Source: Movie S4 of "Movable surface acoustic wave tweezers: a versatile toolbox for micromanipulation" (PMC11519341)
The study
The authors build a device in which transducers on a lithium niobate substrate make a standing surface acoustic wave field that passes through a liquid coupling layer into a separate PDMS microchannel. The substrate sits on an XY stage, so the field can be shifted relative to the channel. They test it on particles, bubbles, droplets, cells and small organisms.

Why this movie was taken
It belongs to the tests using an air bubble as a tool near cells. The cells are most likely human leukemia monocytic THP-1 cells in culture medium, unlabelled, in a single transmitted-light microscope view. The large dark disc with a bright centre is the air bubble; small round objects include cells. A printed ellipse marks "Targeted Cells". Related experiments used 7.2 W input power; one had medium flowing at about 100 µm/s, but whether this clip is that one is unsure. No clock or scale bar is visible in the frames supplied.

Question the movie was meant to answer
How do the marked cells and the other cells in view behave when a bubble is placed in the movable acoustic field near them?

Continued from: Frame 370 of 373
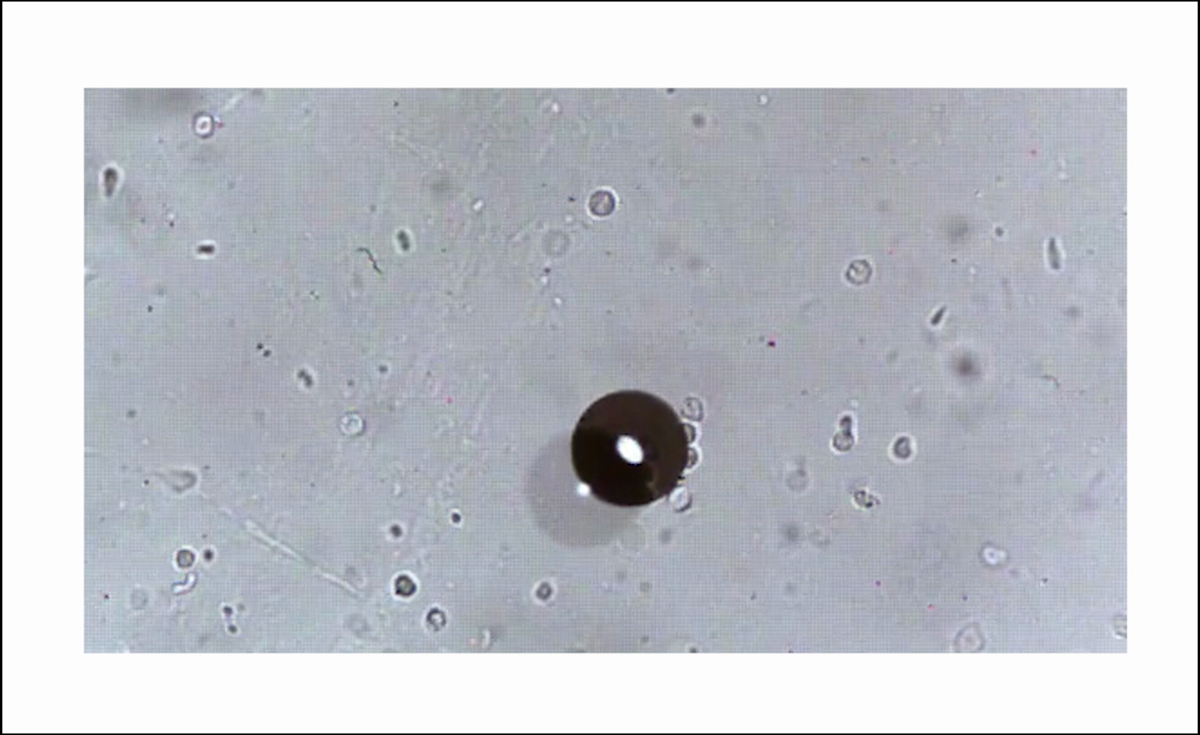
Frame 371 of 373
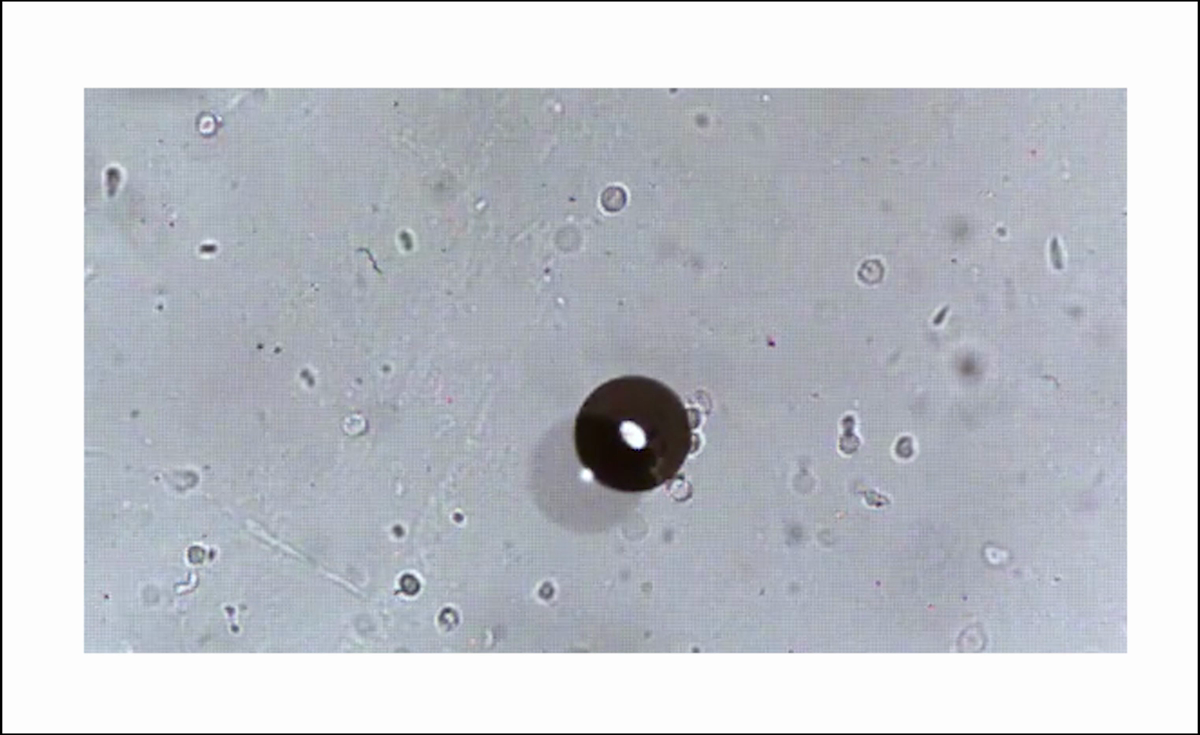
The bubble's downstream row is now being carried across the channel with it, which shows the hold acting sideways to the flow as well as against it. The bubble moves about an eighth of its diameter in the direction it had just begun, while settled bodies shift only slightly downstream with the channel. The two inner rim cells follow almost step for step. The outer two lag by a third to a half of the bubble's crosswise movement: one slides toward the row's centre and overlaps its neighbour, and the other slips back slightly along the trailing flank. This fits a hold strongest at the downstream rim, from short-range acoustic attraction or microstreaming; sheltered flow alone would not readily explain the inner cells' close tracking.

Free cells drift on by about 0.4 of a cell diameter. The irregular body downstream now matches them, but the round cell overlapping a settled body creeps, perhaps delayed by contact or sitting in slower liquid nearer a wall.

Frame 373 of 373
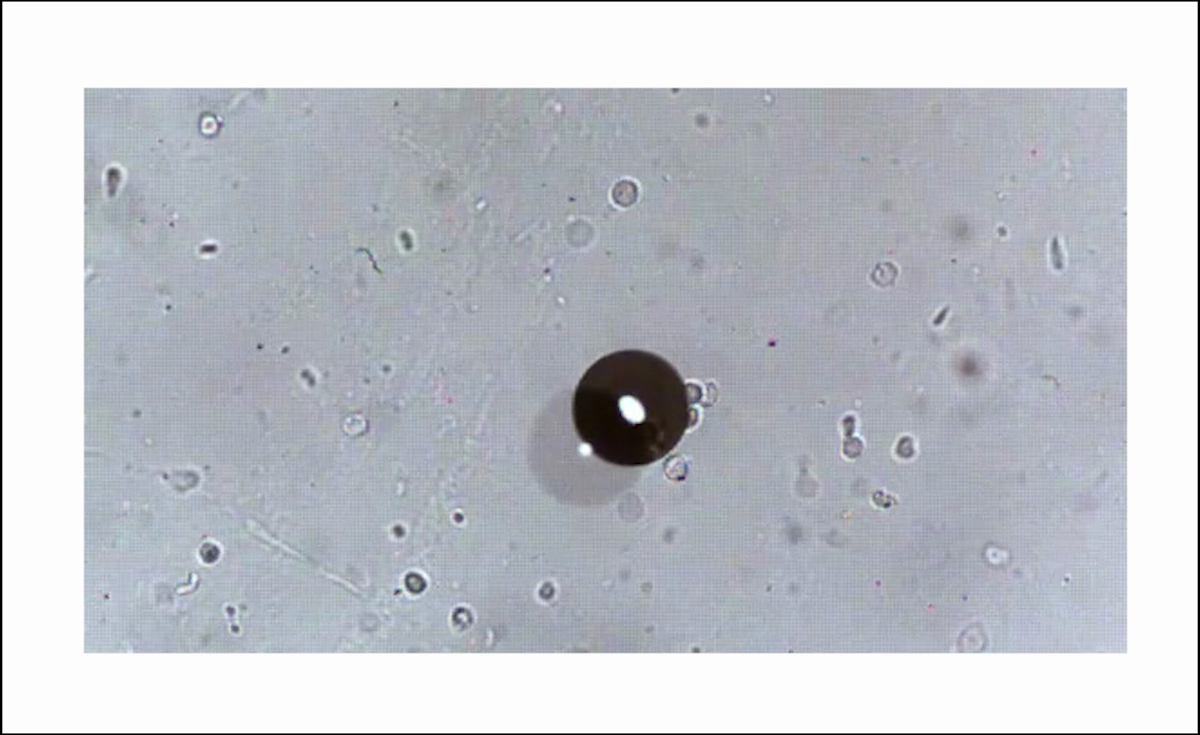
The bubble's hold on the cells is strongest at its downstream rim and weakens outward, so the row rearranges as it is carried. The bubble moves on across the channel by a little over a fifth of its diameter, slowing slightly. The two inner rim cells keep pace. One outer cell covers only a third of that distance and swings around its neighbour until it sits just downstream of it. The other follows about three-quarters as far, slipping along the trailing flank. This favours short-range attraction or microstreaming with sliding contact, without demonstrating adhesion.

Free cells drift half a diameter downstream. The one ahead of the bubble's crosswise path also shifts away from it, probably pushed by displaced liquid.

The clip ends with four cells retained and others passing freely; viability remains untested.

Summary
Round cells, most likely THP-1 monocytes, drift in moving medium past other bodies that appear wall-attached. A bubble, probably held and steered by the acoustic field, disturbs that drift. Liquid it displaces pushes cells aside. Close to its surface, short-range acoustic attraction, microstreaming or sheltered flow can retain them.

No clock is shown, so times are frame numbers. At 26–44 the first marked cell drifts by; between 44 and 46 the bubble breaks away, and by 112 it hides that cell. It reverses by 126 and heads for a new target by 156. At 163–166 a round cell slides out from beneath it, most likely the first marked cell. By 182 two drifting target cells turn back and touch; through 191–206 they are pushed aside, separate and slip past. By 241 one travels with the bubble alongside the earlier rim cell. Both slide around the rim at 246–262 without leaving it, and cells are carried upstream at 297–311, three together by 311. By 370 four line the downstream rim, and through 373 they move across the channel with it.

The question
The movie's title card gives the aim as collecting moving cells, and the movie largely shows this. The first marked cell slides under the bubble (72–112); no other cell is seen to enter before one emerges and rides the rim, so it was probably retained, though its identity while hidden is inferred. The later targets are first redirected and displaced (182–206), then one stays at the rim by 241 and the other is drawn upstream by 297. Followed along the rim, the final row of four (370–373) is both later targets, probably the first target, and one unmarked cell, all held loosely and unequally. Another unmarked cell passes about half a cell diameter from the surface and escapes (311–355), and cells farther away bend only slightly (297, 355), so holding is short-ranged. Settled bodies stay put.

This clip has no field-off comparison, flow tracers or depth information, so acoustic force, microstreaming and wake flow cannot be fully separated. Carriage of one cell through a full reversal (262–297) argues against wake flow alone. In the paper's companion clip (Movie S3), which shows no evident drift, cells ring the bubble on all sides, so shelter from flow is not required there. In another device with still medium, oscillating bubbles trapped cells by streaming drag plus a secondary radiation force, estimated to fall with the fifth power of distance (PMC6724477), which would fit the short reach seen here.

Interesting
First, some bodies resist a bubble that moves free cells past them, and the stationary pair reappears in place at 126 and 182. They could be adherent, activated or dying cells, or debris; THP-1 cells grow in suspension but become adherent when driven to macrophages (PMC5666497). I am fairly sure they are anchored, but unsure why. Viability dye, CD11b staining and integrin-blocking antibody would help.

Second, retained cells differ in grip: at 297 one keeps its rim position while another slides round. Position in the flow probably explains this, but size, stiffness or surface properties could contribute; my confidence is low. Tracer beads, sized beads and actin-disrupting drugs would separate these causes.

Third, touching cells part readily (182–191), and clearly seen carried cells look round, without obvious blebbing. This suggests weak cell–cell adhesion and tolerance of brief handling. I am fairly confident of the separation, but much less so of health: in another device, cells trapped at an oscillating bubble had their membranes permeabilised (PMC6724477), which would not show here. Propidium iodide, calcium imaging and culture after exposure, beside field-off controls, would test for membrane damage or mechanical signalling.

